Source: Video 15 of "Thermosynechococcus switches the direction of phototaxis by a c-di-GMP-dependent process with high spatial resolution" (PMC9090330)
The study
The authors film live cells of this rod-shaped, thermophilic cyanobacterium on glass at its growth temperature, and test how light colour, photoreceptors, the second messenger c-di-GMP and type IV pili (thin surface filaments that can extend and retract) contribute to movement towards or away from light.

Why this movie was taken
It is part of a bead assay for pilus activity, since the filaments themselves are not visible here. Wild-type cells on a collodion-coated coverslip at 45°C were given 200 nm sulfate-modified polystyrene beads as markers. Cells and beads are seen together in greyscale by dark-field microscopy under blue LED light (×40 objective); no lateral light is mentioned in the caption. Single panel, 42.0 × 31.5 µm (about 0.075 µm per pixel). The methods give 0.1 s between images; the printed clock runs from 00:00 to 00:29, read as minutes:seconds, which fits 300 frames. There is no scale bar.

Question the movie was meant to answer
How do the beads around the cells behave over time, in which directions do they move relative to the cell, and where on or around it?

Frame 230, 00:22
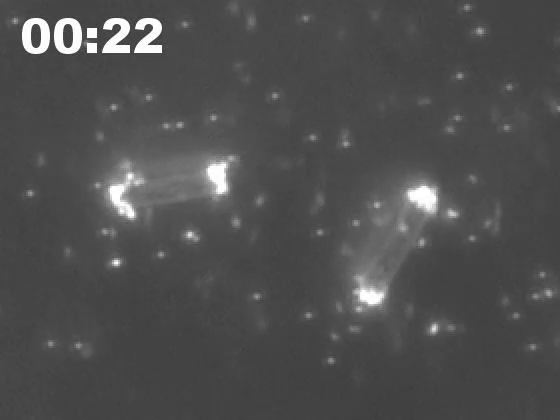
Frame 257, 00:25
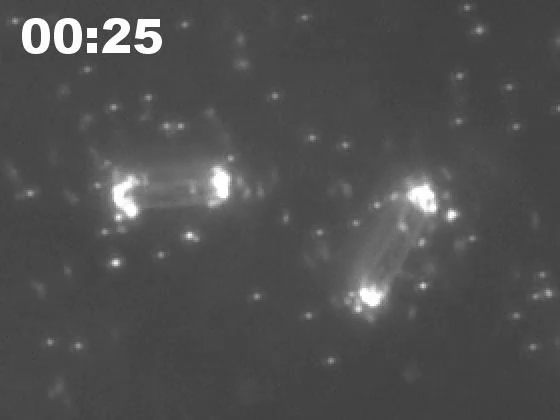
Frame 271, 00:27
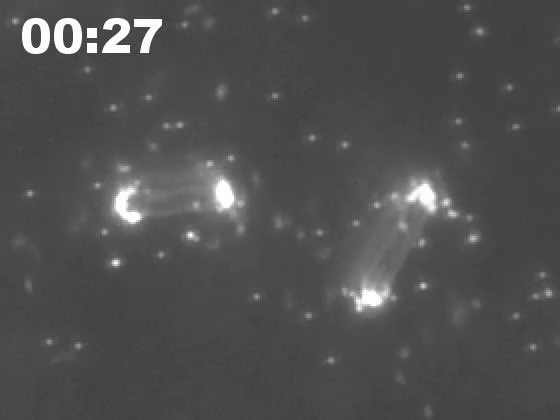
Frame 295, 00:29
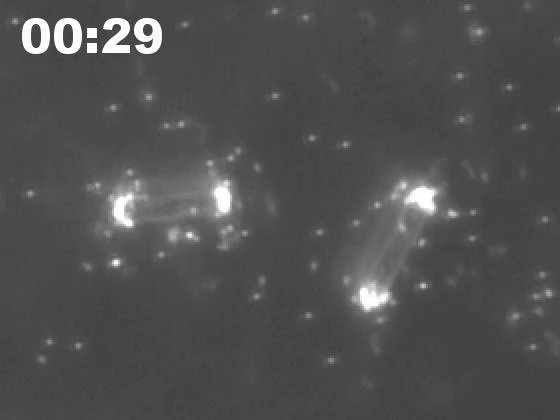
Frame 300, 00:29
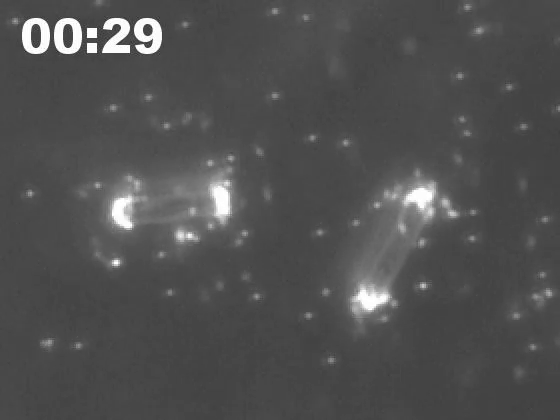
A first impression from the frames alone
A body bead moves about twice as far as the cell axis, as if the rod rolls on its side. Seen: while the cell retreats broadside, the bead goes from about the midline to near the flank that leads the retreat. By eye the bead moves about 1.3-1.4 µm and the local axis about 0.7 µm. Established geometry: a point on top of a cylinder rolling without slipping initially moves forward at twice the axis speed. Inference: at least part of the broadside motion may be rolling about the long axis, not sliding. The notes mention rolling only as 'perhaps'. The bead's height is unknown, and it could have slid over the envelope.

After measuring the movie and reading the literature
One rocking cyanobacterium may partly roll sideways
In one rod-shaped cyanobacterium rocking sideways on glass, three beads on its back moved further than the cell itself, as if it were turning about its long axis, but two beads at its edges did not follow simple rolling and a cell in another movie showed no rolling.

What cannot be tested here comes first: no bead's height is known and no mark is known to be fixed to the cell wall, so rotation of the cell is inferred, not seen.

The reader's measurement is right. While the left-hand cell swings broadside in frames 257-274, a bead on its back moves 1.24 µm and the local midline 0.56 µm. The bead's offset from the midline changes by about 9 pixels, against half a pixel of scatter at rest. Stuck beads do not drift.

It recurs in the same cell. A second back bead moves 14.8 pixels as the midline moves 6.2 one way, then 13.5 as the midline moves 4.2 back. A third moves from the body to the leading flank in frames 48-58. So 3 of 3 back beads, in 4 one-way swings of one cell, outran the midline in the direction of the swing. A flank bead beside the second one shifts slightly in step with it, as one rigid turn would predict.

Other measurements go against simple rolling. A search that took every body bead tracked for at least 15 frames found four. Rolling without slip beat a constant offset for two and lost for the two at the flanks; one of these kept its place while the midline moved 16.7 pixels. That bead can be reconciled with the first bead's turn only if it stands about 14 pixels from the axis. Rotation per distance varies from about 0.7 to 2 times the rolling value, and the first bead starts about 0.3 s before the cell.

In Video 16 a bead bump stays on the leading flank while a cell moves broadside by about 20 pixels (1.5 µm). Rolling should have carried it out of sight, so the one other movie that could be tested shows none. Video 18 had no marker.

I therefore keep a narrow claim: this one cell probably turns partly about its long axis, with slip, during some swings, about as likely as not. The chief rival is that beads, which bind pili in this assay, slide over the surface; early beads do change spacing. The cause is untested.

The paper's text and bead figures do not report rotation. The nearest opened paper, a 2025 review, says spherical Synechocystis mostly do not roll. I found no report for rods in ten searches.

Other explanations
1) Beads slide over the envelope or are moved by pili, without cell rotation: about 35%. For: the paper says sulfate beads bind pili; F and G change spacing in frames 49-57; A also moves lengthwise, s 20 to 27 px; flank beads C and E hold their offset. Against: D's reversal and r = 0.97-0.99 with cell motion.
2) The flank beads are tethered beside the cell and only A, D and G report the body: compatible with the best reading, untested.
3) Strict rolling without slip: under 10%; misfit by C and E and by the variable ratio.
4) Fit error, drift or in-plane turning: under 5%; local flank refits agree, stuck beads hold still.

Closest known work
Nearest opened: PMC12288463 (2025 review, passages). Its Figure 2 legend says spherical Synechocystis in most cases do not roll during movement, and that rod-shaped Thermosynechococcus can move perpendicular to its axis; rolling of rods is not mentioned in the passages returned. PMC9090330 (source, opened): same cells and broadside movement, no rolling. What would be left as new is body-bead evidence suggesting partial rolling in one rod-shaped cell. PMC12393216 (opened, passages): pilus-driven Thermus, flapping of upright cells. PMC4758948 (opened): no rolling of Synechocystis in the passages returned. PMC7568532 (search summary only): Caulobacter rosettes roll like wheels, flagellar. PMC5488941 could not be opened.

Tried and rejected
Drift and repeated frames; smoothed global axis as the source of the effect (local refit); strict no-slip rolling. My first version counted only the back beads; the unselected search lowered the probability. Bead F lost or merged at frames 54-56 and not counted. G being deposited on the glass at (190,235) is a guess from its position. Right-hand cell judged by eye only. Video 16 bump claimed only for frames 1-53, before other beads arrive.

